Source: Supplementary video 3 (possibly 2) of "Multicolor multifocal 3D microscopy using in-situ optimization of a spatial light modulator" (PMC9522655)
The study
The authors build a microscope in which a spatial light modulator acts as a grating, splitting the emitted light into a 3 × 3 array of subimages on one camera, each focused at a different depth. They switch grating patterns to image several colours in turn.

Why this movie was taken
It is one colour channel of a two-colour test without cells. Yellow-green and red fluorescent beads, 100 nm across, are suspended in a thiodiethanol mixture between two coverslips. Video 2 is the yellow-green channel (512 nm), video 3 the red channel (about 610 nm); which is shown is unsure. Greyscale brightness is bead fluorescence. The nine subimages show the same field (about 27 µm wide) at planes 0.5 µm apart, with z = 0 in the centre, so one bead can appear in several. Exposure 50 ms; one two-colour cycle takes about 400 ms. No clock or scale bar is visible.

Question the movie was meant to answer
How do beads of one colour appear across the nine planes, and how do their position and focus change over time, if at all?

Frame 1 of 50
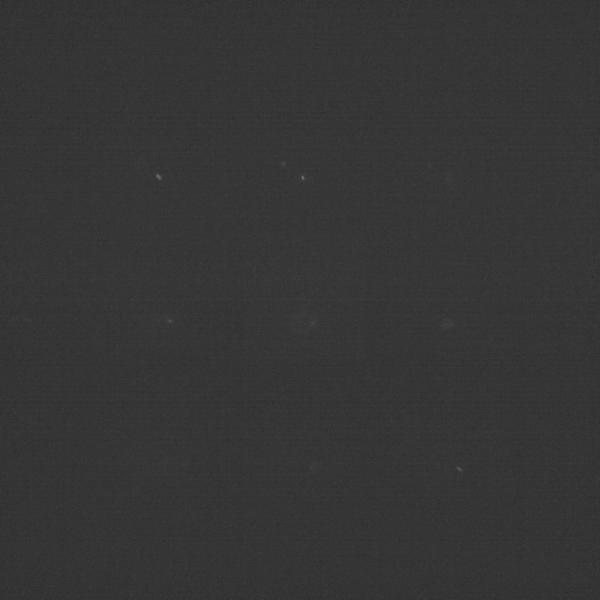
There are no living cells here: the system is a dilute suspension of 100 nm fluorescent beads in a viscous thiodiethanol mixture between two coverslips. Free beads of this size are jostled by solvent molecules and diffuse in all three dimensions, more slowly than in water. If these are free, depth changes of about one 0.5 µm plane could build up over a few 400 ms cycles; beads stuck to glass would hold both position and focus. The movie can separate these cases because all nine depths are recorded in the same exposure.

At the start only a few beads emit detectably. Compact spots at nearly matching field positions in two neighbouring subimages of the top row are probably one bead lying near or between those focal planes; its out-of-focus light forms a blur at the matching position in the middle-right plane and a wider ring at z = 0. A spot offset by about 2.5 µm, compact in the middle-left and bottom-right planes and weakly blurred beside that ring at z = 0, is a second bead at a different depth, because both objects appear side by side in the same plane. A dimmer spot near the first bead may be a third. The streaked spots lie roughly along lines from the array centre, so grating dispersion could explain them better than bead motion. One frame cannot yet show whether any bead is moving.

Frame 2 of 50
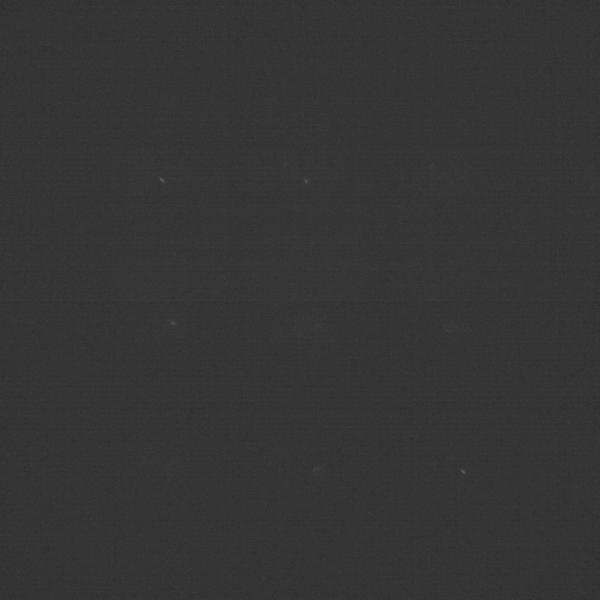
All three beads are mobile, so none is stuck to the glass over this interval. The first bead moves about 1.0 µm, matched in the top-left, top-middle and middle-right subimages. The second, offset bead moves about 0.9 µm in a similar direction in the middle-left and bottom-right planes. Diffusion in a viscous mixture could plausibly carry a 100 nm bead that far in one cycle, but so could slow flow or stage drift, and the similar steps of these two beads fit drift as well as chance. The third, dimmer bead shifts only about 0.4 µm, and more to one side, which argues against purely rigid drift, although its position is less certain.

Depth changes are not clear yet. The first bead's light falls by roughly half in the top-left, top-middle and middle-right planes together, and its z = 0 ring fades as well; a simple focus shift should weaken some planes and strengthen others, so something else, perhaps uneven illumination, probably dims it. The second bead stays compact and about equally bright in the middle-left and bottom-right planes, so it has probably stayed between those depths. One step cannot separate diffusion from drift.

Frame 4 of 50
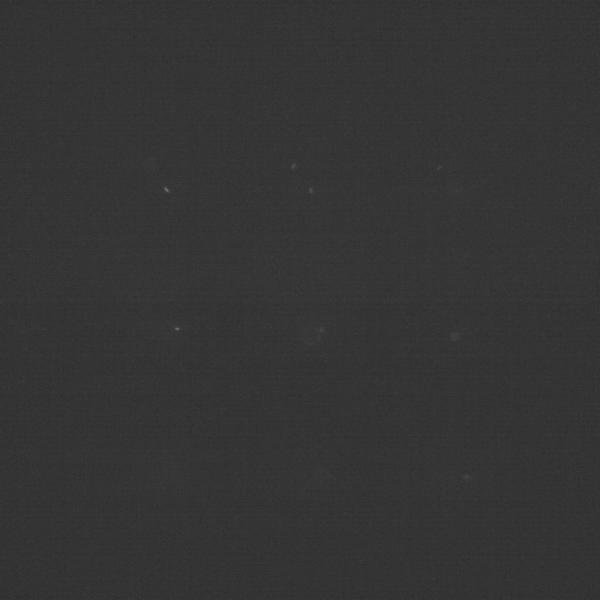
At least three beads are moving separately, in depth as well as sideways, as expected for free diffusion. Over these two cycles the top-left and top-middle images step together by about 2.4 µm, as one bead would, while the second bead's middle-left and bottom-right images move only about 1.5 µm. The dimmer third bead, seen in the top-middle and top-right planes, moves about 1.8 µm in a flatter direction.

The beads' focus also changes differently. The second bead sharpens and doubles in brightness in the middle-left plane and fades in the bottom row, so it has moved in depth toward the middle-left plane. The third brightens in both planes where it is compact, and its blur in the top-left plane becomes visible. The first bead regains most of its earlier brightness in the top-left and middle-right planes, with no clear change of depth. A uniform stage or focus shift would not produce such unequal steps. All three beads share a general direction, however, so slow flow or drift may add to thermal motion. The steps are plausible for 100 nm beads in a moderately viscous mixture.

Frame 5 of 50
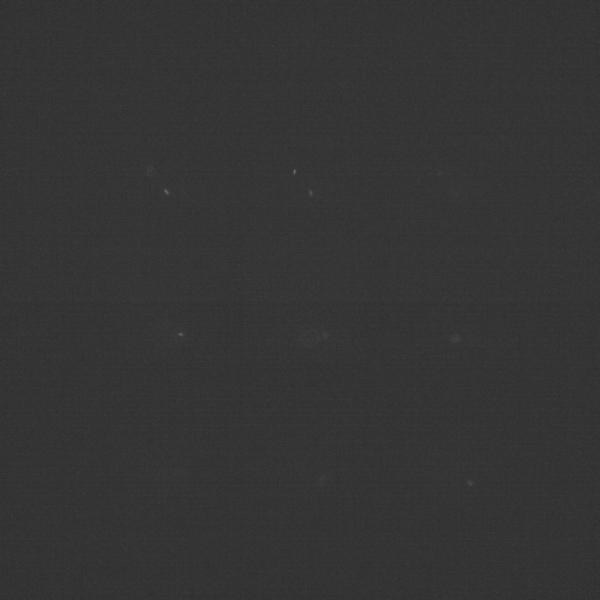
The three beads keep wandering independently, which fits free diffusion better than a rigid stage shift alone. The first bead moves only about 0.5 µm, by nearly the same amount in its top-left and top-middle images. The second moves about 1.5 µm diagonally, matched in the middle-left and bottom-right planes. The third also moves about 1.2 µm, but in a direction closer to the first bead's. All three again share a component toward the same side of the field, so slow flow or drift probably still adds to the thermal motion.

The third bead clearly changes depth: it tightens and more than doubles its peak brightness in the top-middle plane, dims in the top-right one, and its diffuse patch in the top-left contracts to a smaller, brighter blur. It has moved from the top-right side of the top-middle plane into that plane, toward the top-left one. The second bead makes a small change the other way from its last one, dimming slightly in the middle-left plane while its bottom-right image tightens a little, as random motion allows. The first bead stays compact in the top row with its brightness shared much as before, and the blurred patch in the middle-right plane makes the same small step, supporting the idea that this patch is its out-of-focus light. Its ring at z = 0 keeps about the same width, so its depth has hardly changed.

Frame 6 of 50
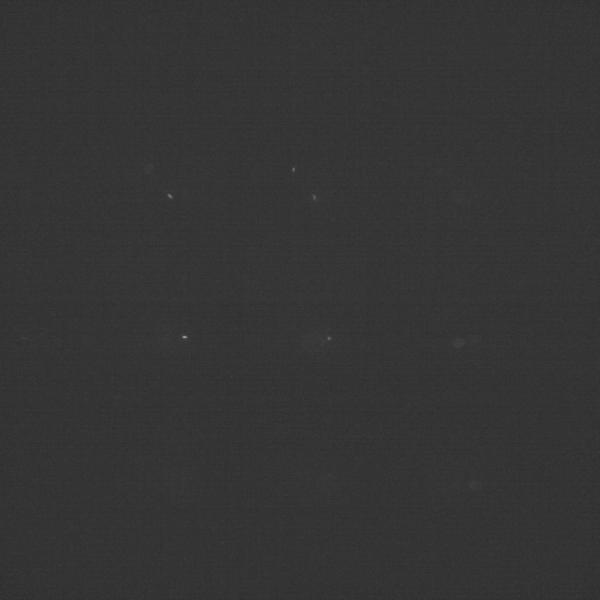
The second bead has moved through depth toward the z = 0 plane. It is now more than twice as bright in the middle-left plane, its faint blur at z = 0 has condensed into a small spot, and its bottom-right image has faded into a diffuse patch. All three images shift the same way by about 1 µm, as expected for one bead, and the change is probably a few tenths of a micrometre in depth.

The third bead reverses direction, moving back about 0.5 µm while the first and second move about 1.2 and 1 µm in nearly parallel directions. Thermal kicks over one cycle can therefore be at least as large as any shared drift, but one reversal does not exclude drift: all three beads still lie displaced toward the same side from where they started. The third bead stays sharp and equally bright in the top-middle plane, so it has kept its depth there. The first stays compact in the top-left and top-middle planes and brightens in both, with a very faint patch at its matching top-right position, so any depth change is small.

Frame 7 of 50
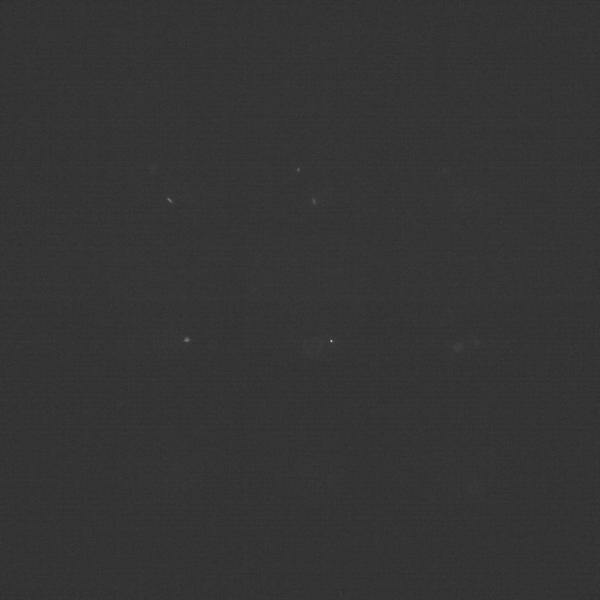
The second bead has diffused into the z = 0 plane, continuing the depth change seen in the last interval. Its central image has sharpened into a bright point while its middle-left image has broadened and dimmed, and the bottom-right blur has almost gone. A faint patch at the matching middle-right position has strengthened, which suggests that this plane lies on the far side of z = 0. The bead moves sideways by about 0.8 µm in both clear images, and its depth shift is probably a few tenths of a micrometre.

The first bead moves about 0.9 µm in the top-left and top-middle planes, with its middle-right blur following. The third moves about 1.1 µm nearly at right angles to it. It dims in the top-middle plane and its top-left blur fades slightly as a very faint patch shows again at the matching top-right position, perhaps reversing its earlier depth change. These unequal steps again show independent thermal motion. Since the first frame, however, the three beads have moved about 5.7, 5.6 and 3.5 µm, all broadly the same way, so a shared drift of roughly 2 µm/s probably lies under the random steps.

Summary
This is a cell-free suspension: 100 nm beads are jostled by thermal collisions with the viscous solvent while slow flow or stage drift carries them all the same way. In frames 1–7, about 2.4 s if each frame is one 400 ms cycle, three beads moved sideways by unequal steps of roughly 0.4–1.5 µm per cycle. At about 2.0 s the third bead reversed while the other two continued, so motion is not purely rigid. By 2.4 s, however, net shifts of about 5.7, 5.6 and 3.5 µm all pointed broadly the same way. The second bead also changed depth: lying between the bottom-right and middle-left planes at 0.4 s, brightest in the middle-left at 2.0 s and sharp at z = 0 by 2.4 s. The first bead stayed near focus in the top-left and top-middle planes, although its light fell by about half in several planes together at 0.4–0.8 s. The third became sharp in the top-middle plane at 1.6 s and stayed clearest there. In the remaining frames, to about 20 s, beads keep entering and leaving the field, and every bead followed for five or more frames drifts the same way at about 1.5–2.7 µm/s.

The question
Largely answered for position and focus. One bead appears compact in one or two neighbouring planes, as a blur or ring farther from focus, and not detectably in the rest; matched steps across subimages identify it. Position and focus both change. Frames 5–7 show this best, as the second bead's light moves from the bottom-right and middle-left planes into z = 0 while the first bead's focus hardly changes. Unequal focus changes argue against a stage or focus shift alone. The beads show a shared drift with random steps on top, but the movie cannot tell flow from stage motion. The channel is not established: the paper's other bead-suspension movie has the same field size but wider subimage spacing, as a longer wavelength would give, so this one is probably yellow-green. One channel alone cannot test two-colour registration.

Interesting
There is no biology here, but three physical points matter for live imaging.

First, all beads share a drift of about 2 µm/s, at every depth seen and for the whole movie; I am confident it is real. Beads in the other suspension movie drift in nearly the same direction at a similar speed. Beads that stay in place in the paper's depth-scan movie hardly shift sideways, which shows that the microscope can hold still, not that the stage did so here. This could be chamber flow or stage drift; including beads fixed to the coverslip would separate the two.

Second, movement about that drift suggests diffusion of about 0.2 µm²/s, with perhaps 0.1–0.4 as a fair range, implying a solvent very roughly 20 times (about 10–45 times) as viscous as water. This assumes a 27 µm field and a 400 ms cycle; measuring the mixture's viscosity separately would test it.

Third, the second bead's path suggests consecutive depths run bottom-right, middle-left, centre, middle-right, and the first and third beads' patterns fit continuing through the top row from left to right. The depth-scan movie supports this: its beads come into focus in that order, with bottom-left and bottom-middle lying beyond bottom-right. Which direction is up is still unknown; stepping a fixed bead through known depths would settle it and calibrate particle tracking in cells.

